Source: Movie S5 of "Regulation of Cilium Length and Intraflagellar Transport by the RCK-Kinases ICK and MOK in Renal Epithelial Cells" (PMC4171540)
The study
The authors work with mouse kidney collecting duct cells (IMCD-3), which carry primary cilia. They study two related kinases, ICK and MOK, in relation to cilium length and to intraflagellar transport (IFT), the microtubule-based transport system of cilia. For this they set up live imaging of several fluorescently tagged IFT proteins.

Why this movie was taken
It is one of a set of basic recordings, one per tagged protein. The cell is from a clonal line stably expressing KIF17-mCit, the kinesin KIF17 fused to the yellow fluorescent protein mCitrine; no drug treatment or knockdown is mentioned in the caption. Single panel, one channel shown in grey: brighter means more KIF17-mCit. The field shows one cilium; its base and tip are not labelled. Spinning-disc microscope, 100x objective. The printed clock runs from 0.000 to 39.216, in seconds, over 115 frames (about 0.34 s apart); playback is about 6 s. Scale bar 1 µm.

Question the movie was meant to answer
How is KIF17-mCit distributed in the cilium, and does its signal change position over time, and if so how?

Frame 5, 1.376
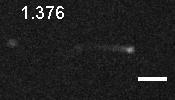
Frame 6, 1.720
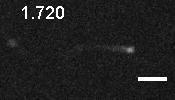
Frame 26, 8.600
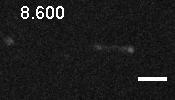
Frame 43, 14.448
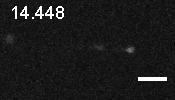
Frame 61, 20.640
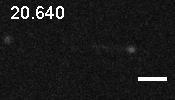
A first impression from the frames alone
KIF17 moves in successive slow groups toward the tip, rather than sitting only in a fixed tip pool. Seen: a weak patch about 1.7 µm behind the pool at 1.7 s strengthens and shifts to about 1.4 µm by 4.8 s and 1.1 µm by 7.6-8.6 s. A second group is about 1.5 µm back near 11 s, and a third about 1.6-1.7 µm back near 16 s, which reaches about 1.0 µm by 20-21 s. Direct movement of this homodimeric kinesin-2 in a mammalian primary cilium is of interest because tip enrichment alone does not show transport. The average of about 0.1 µm per second is slower than typical mammalian anterograde IFT (a few tenths of a µm per second). Inference: the groups may be paused or intermittent clusters, or waves of density whose front moves more slowly than the individual motors.

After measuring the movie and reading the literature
KIF17 travels up the cilium in steady trains
In the one KIF17 cilium filmed, the motor travels in at least two clear successive groups to the tip, as the paper already says; it looks slow by the movie's scale bar, but so do several other tagged proteins, and a mislabelled bar is the likeliest though untested reason.

What could not be tested comes first. There is one KIF17 movie of one cilium, no motor-dead KIF17, no second colour, and no pixel size in the paper's Methods. Mechanism and absolute speed are therefore open.

The movement itself is seen. KIF17 is a kinesin that collects at the ciliary tip, and a tip pool alone does not show travel. A kymograph along the axis shows parallel oblique bands ending at the pool, and none off axis: two strong tracks and one weaker one. The reader's positions are reproduced within about 0.15 µm. Directional correlation towards the tip is 0.374, against at most 0.289 in 300 time-rolled surrogates. The pool keeps its width and lateral position, so focus or tilt does not make the bands. One retrograde streak was fitted, but the whole-movie correlation away from the tip is about zero, so return transport is not established here. The paper's KIF17 image has its base at the dim end, which supports calling the pool the tip.

The interpretation is only partly supported. Line fits give 0.17-0.18 µm/s by the printed bar and the two strong tracks run straight, without visible pauses. Other methods gave less: 0.10-0.14 from an automatic search and 0.02-0.11 from a tracker that probably hops between bands. No dominant faster population was found, although tracks spiked in at 0.45 are recovered. The slowness is not special to KIF17: slow directional movement beats every surrogate in 4 of 5 other proteins' movies, with KIF3B marginal.

The paper reports about 0.45 µm/s for KIF17. The likeliest reason for the mismatch, by inference, is the movies' scale bar. By it the cilia are mostly 150-190 nm wide in all six movies, thinner than light microscopy should show, while the KIF17 shaft in Figure 3A is about twice as wide by its own bar, judged by eye. Correcting would give about 0.37-0.40 µm/s. Against this, IFT20 would still be slow, the lower KIF17 estimates would reach only 0.22-0.31, and this cilium would become at least 6.4 µm long, above the paper's 3.5 µm mean. Truly slow transport is the main rival; Kif17:mCitrine averages 0.23 µm/s in mouse olfactory cilia.

KIF17 travelling to the tip is stated and quantified in the source paper (84 anterograde and 94 retrograde particles) and reported in olfactory neurons (PMC4284812). Nothing biological is new; what remains is a caution against reading speeds from these movies' bars.

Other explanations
1) Truly slow IFT in these filmed cells (about 0.1-0.2 µm/s). For: bar and clock taken literally, cilium lengths near the paper's mean, and Kif17:mCitrine at 0.23 µm/s in olfactory cilia (PMC4284812). Against: implausibly thin cilia; published 0.40-0.45 in these lines. About 22%. 
2) KIF17-specific slow or paused clusters, or a density front slower than its motors (reader's inference). Against: two straight tracks without pauses; no dominant faster movement although a 0.45 spike-in is recovered; 4 of 5 other proteins' movies also slow. Single motors cannot be resolved here, so a density front is not formally excluded. About 5%. 
3) Wrong clock. Clocks differ between movies (0.316-0.360 s steps) and their end times agree with the caption durations, but clock and caption could share an error; this would not explain the thin cilia. About 5%. 
4) Focus, tilt or curvature. Against: several parallel bands at once, constant tip FWHM, stable lateral position. About 1%; loss of the proximal shaft late may be bleaching plus defocus. 
5) Stationary flicker or bleaching: rejected by the null, <1%. Rivals 1 to 3 concern the slowness; 4 and 5 the movement itself.

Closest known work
Nearest: PMC4171540 (source; opened): same cell line, same construct, same movement in both directions; differs only in speed, 0.45 µm/s against 0.10-0.18 by the movie's bar. PMC4284812 (passages opened): Kif17:mCitrine particles moving both ways along mouse olfactory cilia with tip accumulation, 0.23 µm/s anterograde; different cell type. Its table lists IMCD3 IFT88 at 0.38/0.56 µm/s. PMC5808637 (passages; abstract in search): GFP-Kif17 tip localisation depends on Arl3/RP2; no KIF17 velocity in passages read. PMC3736543 (passages): IFT88 trains moving processively in live cells. PMC5451262 (passages): IFT88-YFP trains in IMCD3; no KIF17 passage. Left as new: nothing biological; only the mismatch between movie scale and published speed.

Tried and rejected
Peak-following tracker: 0.02-0.11 µm/s, judged to hop between bands; replaced by line fits. First velocity score returned nan at high speeds; replaced by lag correlation with spike-ins and nulls. Left blob as ciliary base: it moves and vanishes. Noise spectra: resampling or compression cannot be told apart; not used. Matching movies to printed kymographs: no axis scales. Faster tracks in other movies: best rightward speeds in KIF3B (0.44) and IFT43 (0.32) lie below their nulls, so neither shown nor excluded.

